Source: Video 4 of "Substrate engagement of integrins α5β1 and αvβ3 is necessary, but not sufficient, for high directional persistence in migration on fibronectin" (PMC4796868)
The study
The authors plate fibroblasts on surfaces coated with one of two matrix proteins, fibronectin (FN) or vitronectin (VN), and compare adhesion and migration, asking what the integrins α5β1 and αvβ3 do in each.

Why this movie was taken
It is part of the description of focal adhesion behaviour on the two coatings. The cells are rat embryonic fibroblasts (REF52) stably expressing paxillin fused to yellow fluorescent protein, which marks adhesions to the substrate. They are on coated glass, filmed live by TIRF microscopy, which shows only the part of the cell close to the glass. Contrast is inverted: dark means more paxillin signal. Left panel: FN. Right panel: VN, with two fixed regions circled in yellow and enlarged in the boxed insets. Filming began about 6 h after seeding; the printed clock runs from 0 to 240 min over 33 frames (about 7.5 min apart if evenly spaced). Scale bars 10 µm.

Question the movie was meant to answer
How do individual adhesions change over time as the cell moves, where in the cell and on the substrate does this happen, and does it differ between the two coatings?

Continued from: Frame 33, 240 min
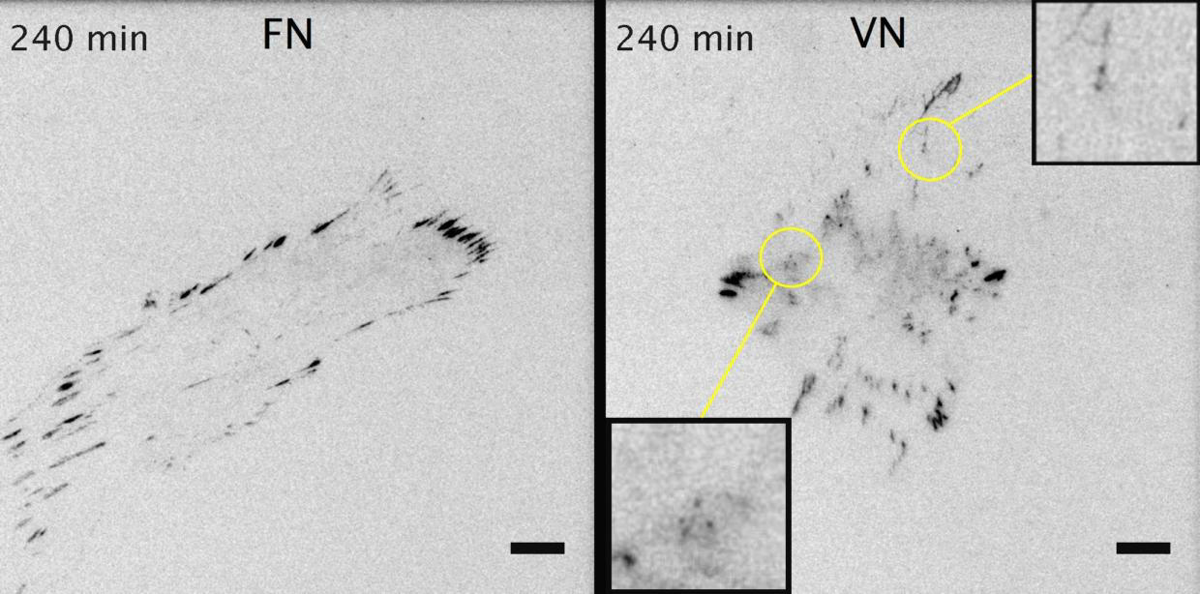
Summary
Fibroblasts move by building integrin adhesions that resist actomyosin pulling, then releasing or sliding them; paxillin reports this cycle. On fibronectin, the already elongated cell keeps one axis for 240 min. Its narrow end reaches the edge of view by about 120 min, with slender adhesions forming behind the margin, while the broad rear's band of plaques slides 20–24 µm along the cell axis, thinning at one corner only near the end. On vitronectin, the nearly round cell anchors at its rim and repeatedly loses sectors, then rebuilds many of them on the same sites. The upper circled cluster is released by 45 min and the left-hand group by 52; other sectors fail by 75–82 and 127. Three left-hand plaques re-form by 82–90 and again by 195, and an upper row lost by 127 returns to its sites at 172. A broad front forms at 172–180, advances until 210–217 and is nearly gone by 240, while contacts return at the former rear. Tension probably drives the abrupt losses. The centre of its adhesions ends about 12 µm from where it began, after several changes of direction.

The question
The movie answers largely, for these two cells. On fibronectin, adhesions form near the leading end, thin or shift along the flanks and slide at the rear (0, 67, 120, 195 and 240 min). On vitronectin, most grow and disappear in place around the whole rim, and later ones often re-form on sites emptied earlier. In the vitronectin panel, 45% of newly occupied adhesion area had held an adhesion earlier, falling to about 31% if new adhesions are displaced by 2.3 µm and 17% at 6 µm; on fibronectin it is 18%, no more than for displaced positions. A second pair of paxillin cells from the study likewise shows small front adhesions on fibronectin and plaques all around the rim on vitronectin. Paxillin cannot show which integrin is responsible; the study's β3 recordings show it in adhesions on both coatings.

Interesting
First, vitronectin sites seem to be remembered. The left circle's plaques at 195 min match those at 90 closely, and the upper row at 172 overlaps that at 112 although no paxillin was detectable there from 127 to 165. Confident of reuse, unsure of the mark. Migrating cells can leave ligand-bound integrin on the matrix (PMC5674152); remodelled vitronectin or a recurring cell shape are alternatives. Image membrane, integrin β3 and labelled vitronectin during the empty interval, and photobleach or ablate a vacated site.

Second, neighbouring vitronectin plaques often vanish together within one or two frames. One failure may overload the next; a local signal could also do this. Moderately confident of tension. Test with traction microscopy, laser cutting and mild myosin inhibition.

Third, the fibronectin rear accelerates, from about 3 µm/h in the first 90 min to about 7 µm/h after 120. Its plaques move less per frame than their own length and can be followed, so they slide rather than being replaced between frames. How they slide is unknown: they may renew their inner edges or slip on the matrix, as adhesions do when β3 integrin's coupling to paxillin is weakened (PMC8007706). Test with faster imaging, photoconverted paxillin and α5β1 blockade.

